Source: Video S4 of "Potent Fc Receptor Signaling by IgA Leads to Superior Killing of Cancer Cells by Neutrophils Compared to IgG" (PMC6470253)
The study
The authors compare IgA and IgG antibodies against tumor antigens in how freshly isolated human neutrophils respond to antibody-coated tumor cells, looking at Fc receptor expression, binding and signaling.

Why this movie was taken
It belongs to the live-cell imaging of neutrophils with tumor cells. A431 human tumor cells, harvested and in suspension, are labeled with calcein (green, a cytosolic dye kept by cells with an intact membrane). They are mixed with unstimulated primary human neutrophils (no label stated; seen in transmitted light, grey) and anti-EGFR IgA2 (5 µg/ml), 10 neutrophils per tumor cell. No DNA dye is listed for this movie. Single panel, widefield, 20x objective, 37°C. Imaging began as soon as possible after adding antibody, 30–60 s between frames, for up to 2 h; the exact interval is not given and no clock is printed. Scale bar 50 µm.

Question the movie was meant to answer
How do neutrophils and antibody-treated tumor cells behave and interact over time, and does the state of the tumor cells change?

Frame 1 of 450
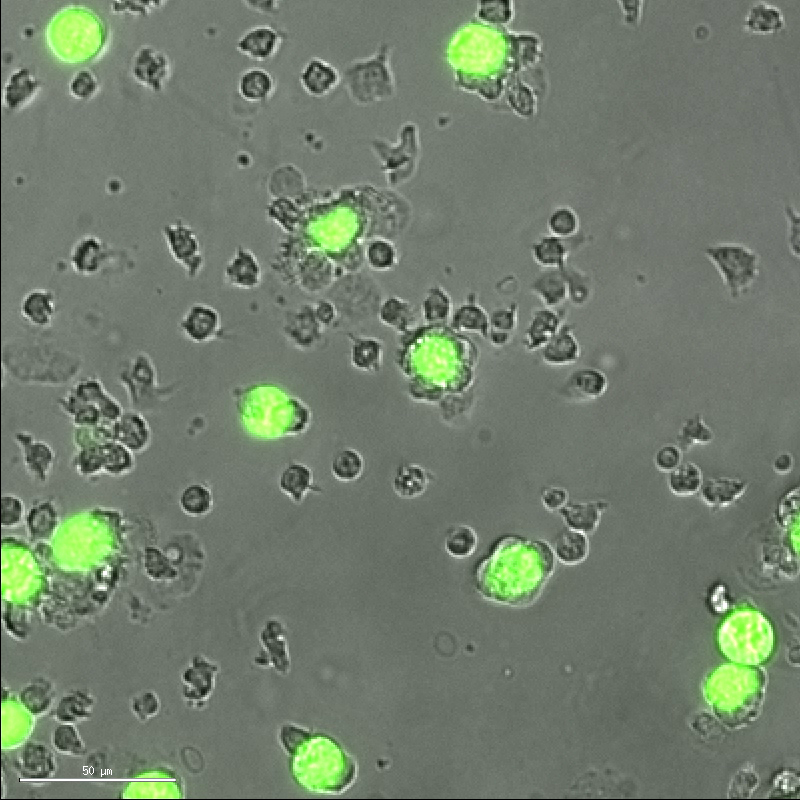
The system pairs A431 carcinoma cells, which carry very high levels of EGFR, with human neutrophils, and anti-EGFR IgA2 bridges the two. The antibody's Fab arms bind EGFR, while its Fc engages FcαRI (CD89) on the neutrophil. From other work, clustered FcαRI signals through the ITAMs of its FcRγ chain to drive adhesion, spreading, degranulation and release of LTB4, which recruits more neutrophils. Neutrophils can also kill antibody-coated targets by tearing off pieces of membrane (trogocytosis). Calcein stays in the cytosol while the tumor membrane holds, so its loss would report lysis, and calcein appearing in neutrophils would suggest uptake of tumor material.

Engagement is already under way. Most tumor cells, about 18 µm across and still round, have at least one neutrophil attached, and several neutrophils have flattened against their target, as expected of a tight, receptor-driven contact. Some targets carry a whole collar of neutrophils, while one is still almost bare, so recruitment is uneven. Many unattached neutrophils have pointed or elongated shapes, suggesting polarization and crawling; others remain round. Most tumor cells hold calcein strongly and so are probably intact. One neutrophil cluster surrounds only a faint calcein patch, possibly a tumor fragment or a cell that has already leaked.

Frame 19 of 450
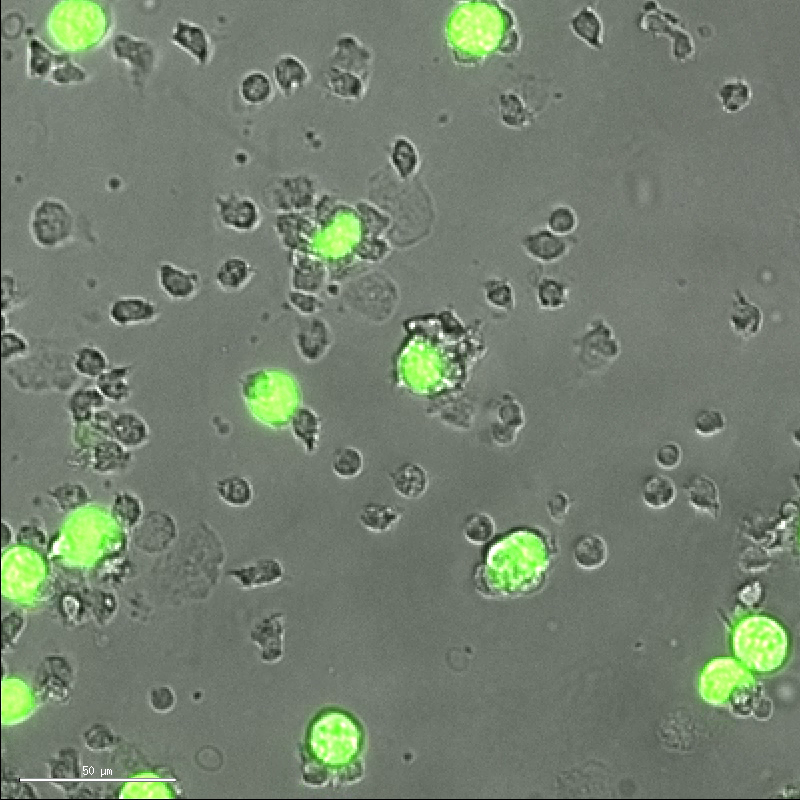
The neutrophils are concentrating on some antibody-coated targets while repeatedly gaining and losing contact with others. Around the central tumor cell, neighbours that had lined up nearby have closed in and packed with its collar into a crowded mass on one side, with individual borders hard to separate. Such lopsided build-up fits local recruitment, possibly through LTB4 from FcαRI-activated cells, although random encounter followed by antibody-mediated capture could also produce it. Elsewhere, a neutrophil elongates away from its target while still touching it, and the formerly bare tumor cell now has neutrophils beside it.

Some neutrophils have become broad and pale. One beside the upper cluster has spread considerably, probably through strong adhesion to the substrate, though early death could also flatten it.

Most tumor cells still hold calcein, so neutrophil contact has not yet caused widespread membrane failure. The cell at the field's edge now shows only faint calcein among neutrophils, but whether it leaked or moved out of view is unclear.

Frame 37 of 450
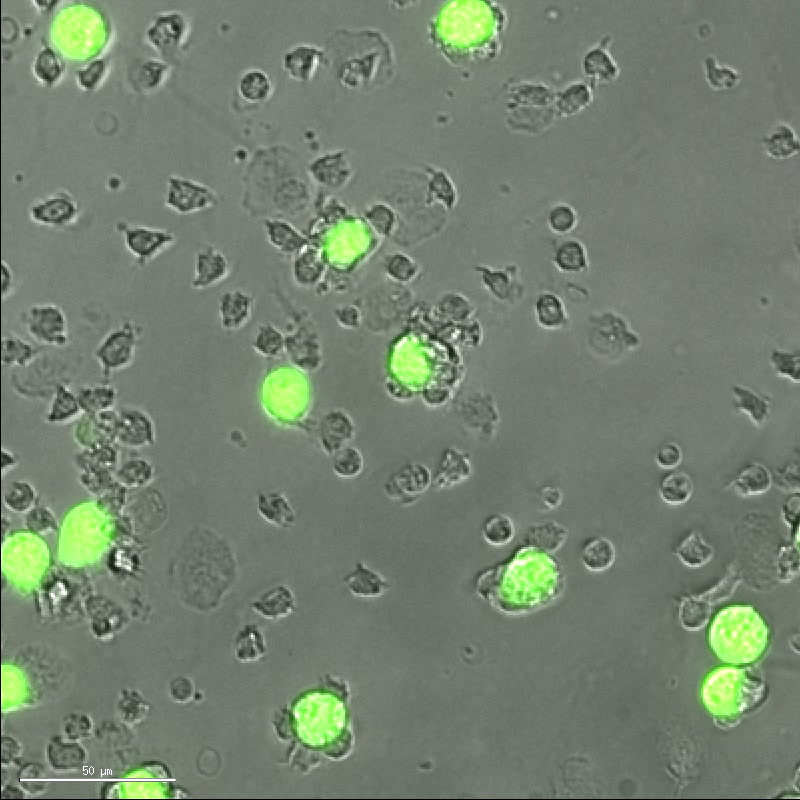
The neutrophils are tightening their grip on antibody-coated targets, and the contacts now visibly deform tumor cells. On the lower cell of the tumor pair, neutrophils that sat as a loose cluster have flattened into a cap over one side, as expected when FcαRI-driven actin remodeling widens a contact; trogocytosis could be under way there, but no calcein is seen in the neutrophils. A tumor cell in the left-hand group has been drawn into a teardrop, probably by neutrophil pulling or crowding. The indented tumor cell in the upper cluster has rounded up as its collar thinned, so some deformation is reversible. The central collar has also loosened into separate neutrophils, so its crowding was not a steady build-up.

More neutrophils have spread into thin, pale sheets near the upper cluster and by the field's edge. Others crawl, one trailing a long tail, while a few stay round and nearly still, so activation is uneven. The main tumor cells still hold calcein, with no clear lysis yet.

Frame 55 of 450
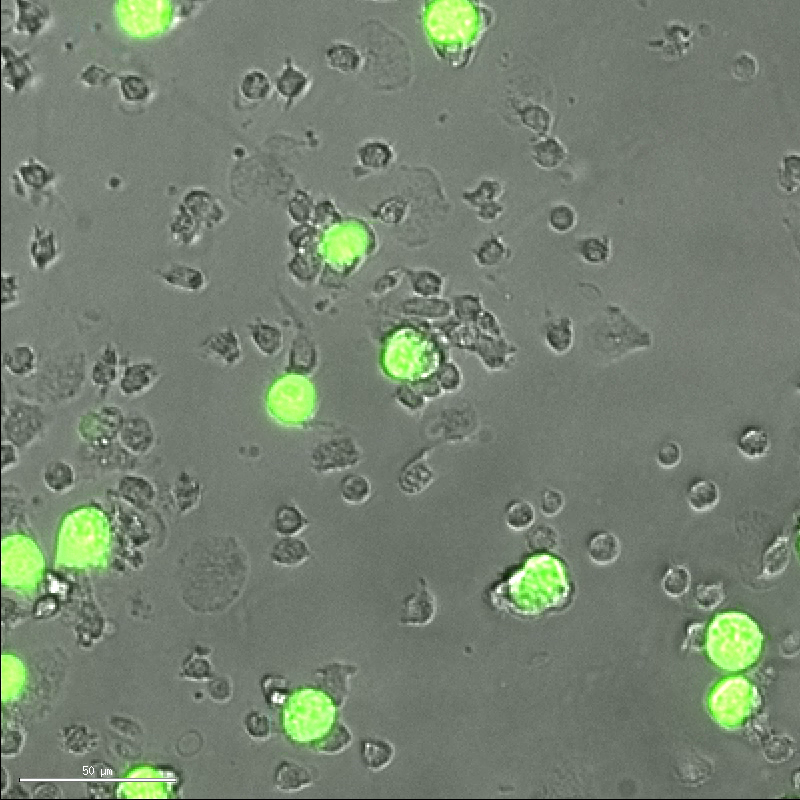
The neutrophils are remodeling their contacts and, for the first time, appear to be moving a target. The formerly bare tumor cell travels about 20 µm along the field's edge, in two jumps of about 10 µm, while neutrophils touch its flanks. Debris on the substrate stays fixed, so this is not stage drift; traction by attached neutrophils is probable, though a loosely attached cell could also roll.

On the lower cell of the tumor pair, the neutrophil cap shifted along the surface and then thinned, and the tumor cell largely rounded out. That cap was therefore a transient grip. At the central target, much of the collar has peeled into a trailing mass and the tumor cell has regained its round outline.

Other contacts are more persistent. The isolated target near the pair has become angular beneath closely applied neutrophils, and the left-hand teardrop keeps its shape. Sustained FcαRI signaling and integrin adhesion probably hold these contacts. A neutrophil on the lone central-left tumor cell stretches a long tail away while staying attached, a sign of firm adhesion.

The targets still hold calcein, and no clear transfer into neutrophils is visible, so trogocytosis remains possible but unproven.

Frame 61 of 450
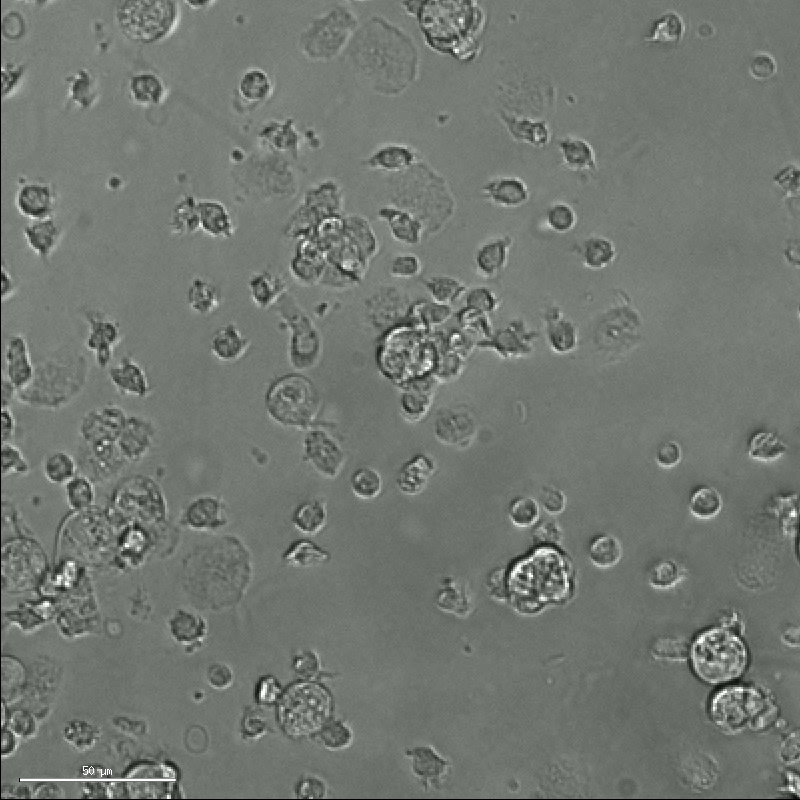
The neutrophils keep exchanging and reshaping contacts while the tumor cell bodies stay in place. Calcein is missing from every tumor cell at once, including those with little neutrophil contact, which fits an unrecorded fluorescence channel rather than synchronized lysis, so membrane integrity cannot be judged here.

Without the calcein overlay, neutrophils can be seen crowding over parts of their targets as well as around them. The upper tumor cell is largely obscured by overlapping neutrophils, and the isolated target near the pair has a tight, lobed outline, consistent with sustained FcαRI and integrin adhesion holding neutrophils against it. The lower cell of the pair also looks cleft, probably where neutrophils overlie or press into it.

Other contacts are giving way. The long-tailed neutrophil appears to have pulled off the lone central-left target, so its firm adhesion was reversible. The lowest complete target stays round, with separate neutrophils at its rim and no engulfment visible.

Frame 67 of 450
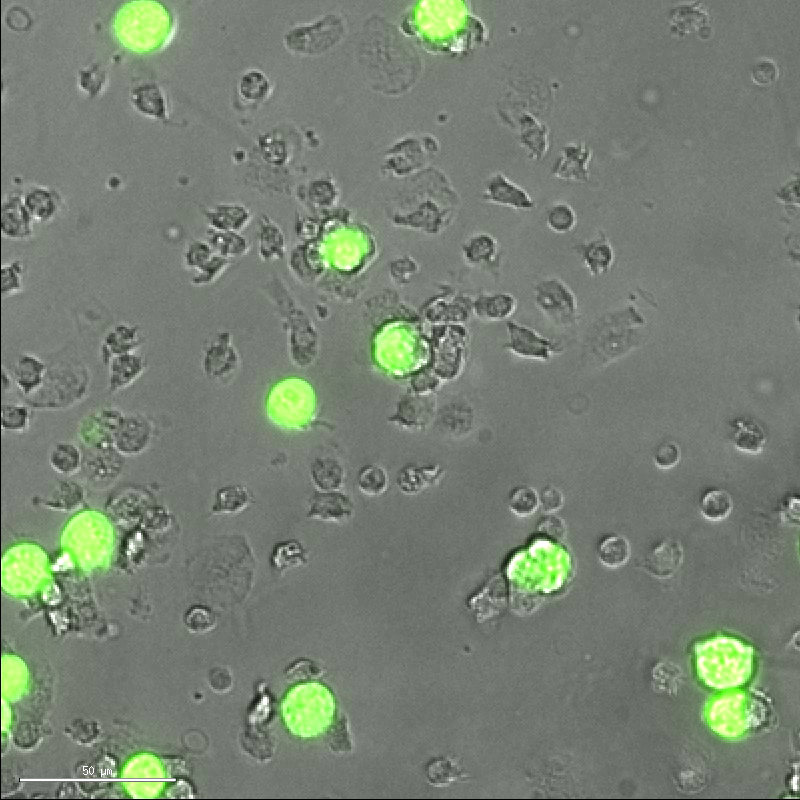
The tumor cells have kept their membranes intact through this interval. Calcein is bright again in all the main targets, and cells that had leaked would not regain the dye, so its absence in the last note was a missing channel.

The neutrophils meanwhile keep reworking their contacts. On the lower cell of the pair, a neutrophil fills a calcein-free bite at one side, so the earlier cleft was probably a neutrophil pressing in. The isolated target is still lobed, with several spread neutrophils at one end. The lowest complete target stays round while neutrophils flatten or lengthen along its rim, probably through FcαRI-driven actin remodeling.

The lone target now has little neutrophil contact, but a thin strand still projects from its edge. It lies on the flank opposite the long-tailed neutrophil, where another neutrophil had pulled away by about frame 31, so it is probably a membrane tether left by that earlier contact. In the left-hand cluster, faint calcein lies over one roughly neutrophil-sized body. Uptake of tumor material is possible, but a fragment beneath or beside the neutrophils would look the same.

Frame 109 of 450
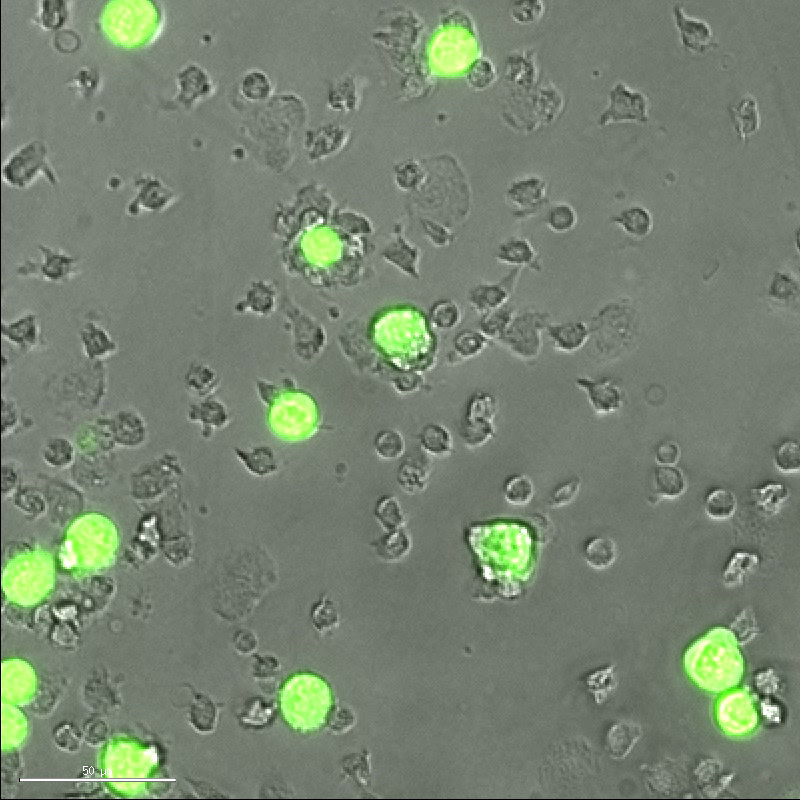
The neutrophils are sorting targets into held and released ones, and all the main tumor cells still retain calcein. The isolated target near the pair stays gripped throughout and is displaced about 12 µm: its trailing neutrophil detaches, but others remain pressed onto one side as it goes from lobed to nearly triangular. Sustained FcαRI signaling and integrin adhesion probably maintain this pull.

Around the upper-cluster target, neutrophils flatten into a ruffled rosette, while its calcein-filled body becomes rounder. It is only slightly narrower, about as much as neutrophils covering its edges would explain, so it is probably a small cell rather than one losing membrane.

Other grips relax. The neutrophil mass beside the central target disperses, leaving a few closely applied cells, and the lower cell of the pair loses its bite, confirming a reversible indentation; its partner is now drawn to a blunt point. The lowest complete target keeps little more than one rim contact, while neutrophils newly reach the lone target.

The faint calcein body in the left cluster has stayed put, so it is not a crawling neutrophil carrying cargo; a fragment or an immobile neutrophil remains possible.

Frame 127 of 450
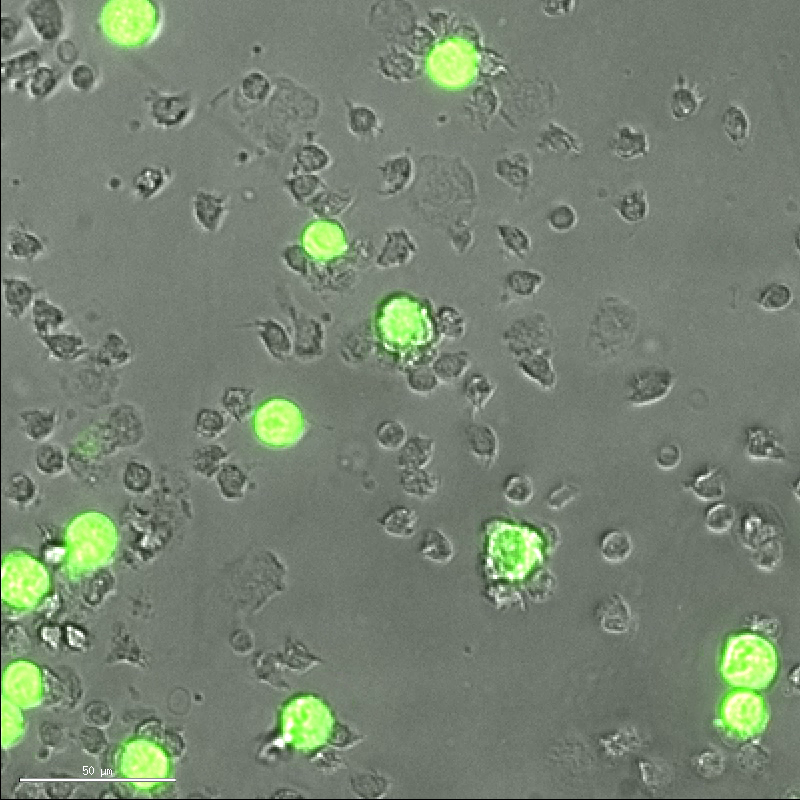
The neutrophils are redistributing over the tumor surfaces, and contact still does not mean lysis, because every main target keeps its calcein. At the lowest complete target, a refractile neutrophil moves from beside the cell onto its body, passes over it and ends at its lower rim. It may crawl across the antibody-coated surface by making and breaking FcαRI and integrin bonds, but the tumor cell itself shifts about 8 µm away and then back, so it could also be rolling and carrying the neutrophil with it.

The upper-cluster rosette has opened up, and its target is round and small with its edge now exposed. Its width relative to the nearby lone target has barely changed since the start, which favors an originally small cell over shrinkage or membrane loss.

Forces on the targets also shift. The pair's pointed upper cell rounds out as its neutrophil contacts change. The upper cell of the left-hand group carries a blunt, fuzzy calcein-filled extension on the side facing neutrophils, probably membrane pulled out or pressed there. The isolated target stays angular under its persistent grip. At the top, neutrophils rearrange into a partial collar.

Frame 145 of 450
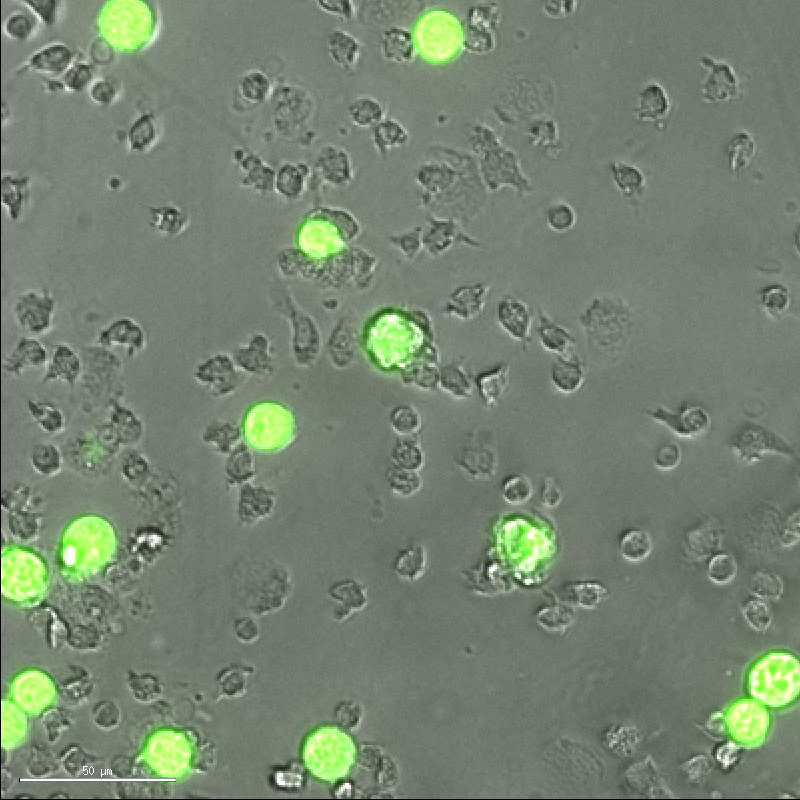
The neutrophils now seem to be moving several targets at once as well as gripping them. The top tumor cell shifts outward as its collar thins to a few neutrophils, while the lowest complete target travels roughly 12 µm the opposite way and the pair swivels. These directions differ and debris on the substrate stays fixed, so stage drift cannot explain them. Neutrophil traction is probable, though loosely attached tumor cells could also roll or drift.

Grips continue to turn over. The isolated target changes from angular to rounder as neutrophils separate from its lower side, so even that long-held deformation is partly reversible. The upper cell of the left-hand group is otherwise round but keeps its fuzzy calcein-filled extension between its neutrophils. Neutrophils pack into a band under the small upper-cluster target while another presses over its top, and others gather along one side of the lone target.

All main targets retain calcein, so pulling and crowding have not yet produced clear lysis.

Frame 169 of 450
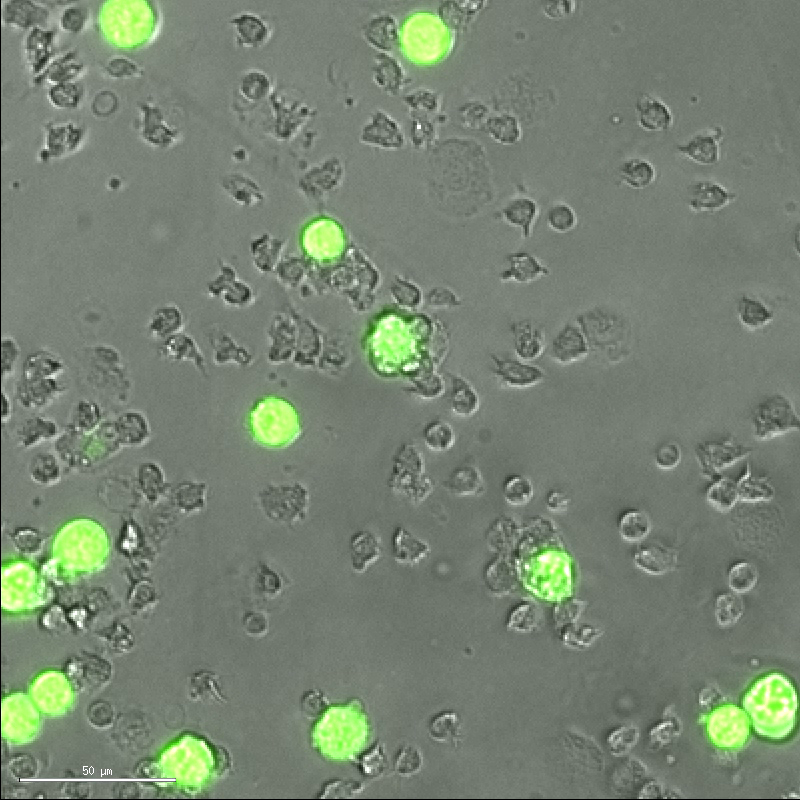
The neutrophils have reorganized around the isolated target near the pair, from wrapping much of it to massing along one side. As several broad cells spread there, the tumor cell shifts about 12 µm away from them and becomes compact and angular again. Pushing or squeezing by the spreading neutrophils probably drives this, although neutrophils pulling from below could contribute. Its visible calcein area shrinks, but overlap could hide part of it.

Around the central target, neutrophils press into one flank and leave its outline scalloped. The upper-cluster target has lost the neutrophil over its top, yet remains round and about 13–14 µm across, close to its width at the start, so an originally small cell explains it better than volume or membrane loss.

The lone target sheds most of its contacts, while the lowest complete target shifts back and gains small surface bumps, possibly blebs or pulled membrane. All main targets retain calcein, so these stresses still do not show lysis.

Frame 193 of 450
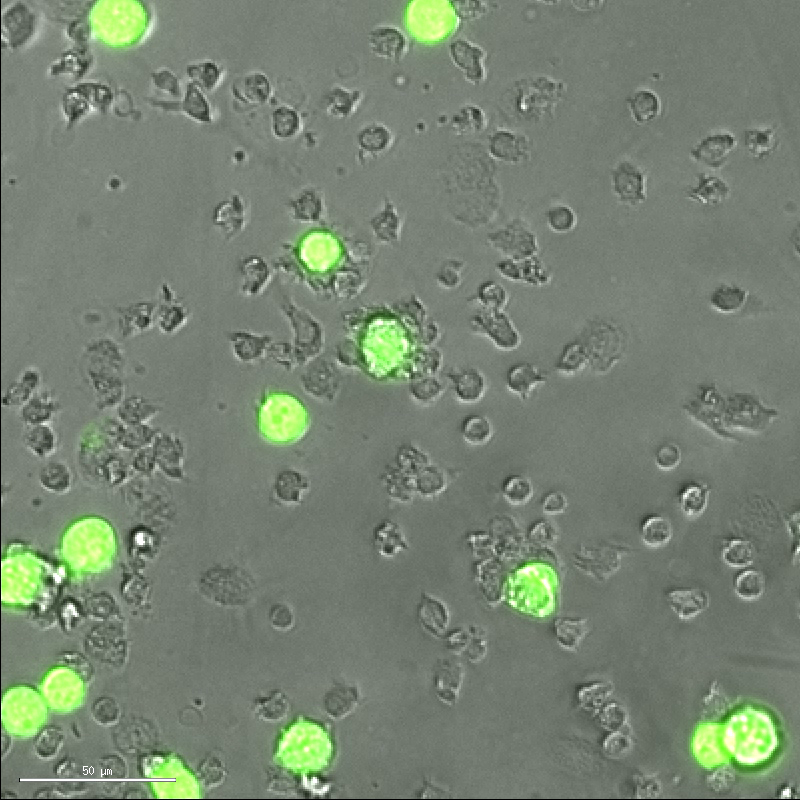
The neutrophils have tightened around the central target, extending from one crowded flank to a ruffled collar around most of it. Its calcein body is narrower and still scalloped, probably because FcαRI-driven contacts press into it. Trogocytosis could contribute, but neutrophils covering its edge could look the same.

The isolated target stays pinned to the neutrophil mass on one side and shifts with small changes in shape, although neutrophils on its free side come and go. The lowest complete target smooths out, then becomes angular again as it moves about 13 µm, so its earlier bumps were not progressive blebbing. The pair's upper cell now overlaps its partner.

Neutrophil spreading is also reversible: a broad, pale cell below the lone target contracts into a compact form while a neighbour flattens. That weakens early death as a general explanation for spread neutrophils. The lone target stays nearly bare, and all main targets retain calcein, showing no clear lysis.

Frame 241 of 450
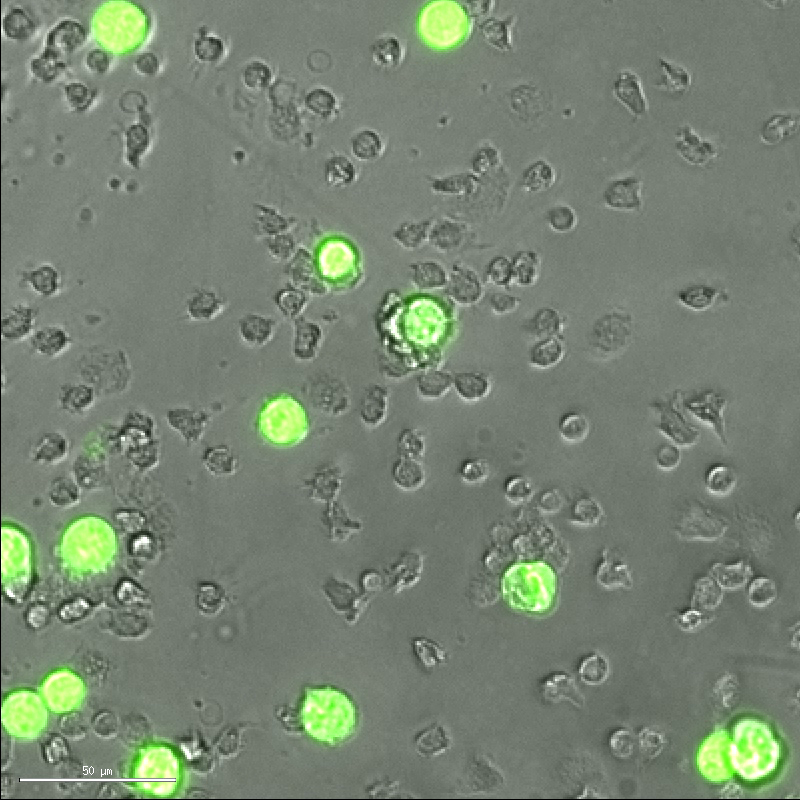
The neutrophils have shifted their hold on the central target from a broad collar to a dense mass on one flank, and the tumor cell has moved about 15 µm away from where it sat. Neutrophils there now look thick and refractile, probably piled up the target's side. Its calcein body has become rounder and somewhat smaller, so the earlier scalloping was largely reversible, though trogocytosis or overlying neutrophils could account for the lost area.

In the left-hand group, the upper tumor cell keeps its calcein-filled fringe on the side facing neutrophils even as those neutrophils change. These projections may be membrane pulled out by neutrophils, persistent blebs, or the tumor cell beginning to spread. Its partner draws away toward the field's edge as neutrophils between them rearrange.

The isolated target rounds out but stays beside its neutrophil mass, while the lowest complete target moves again with only slight contact. All main targets retain calcein, so there is still no clear lysis.

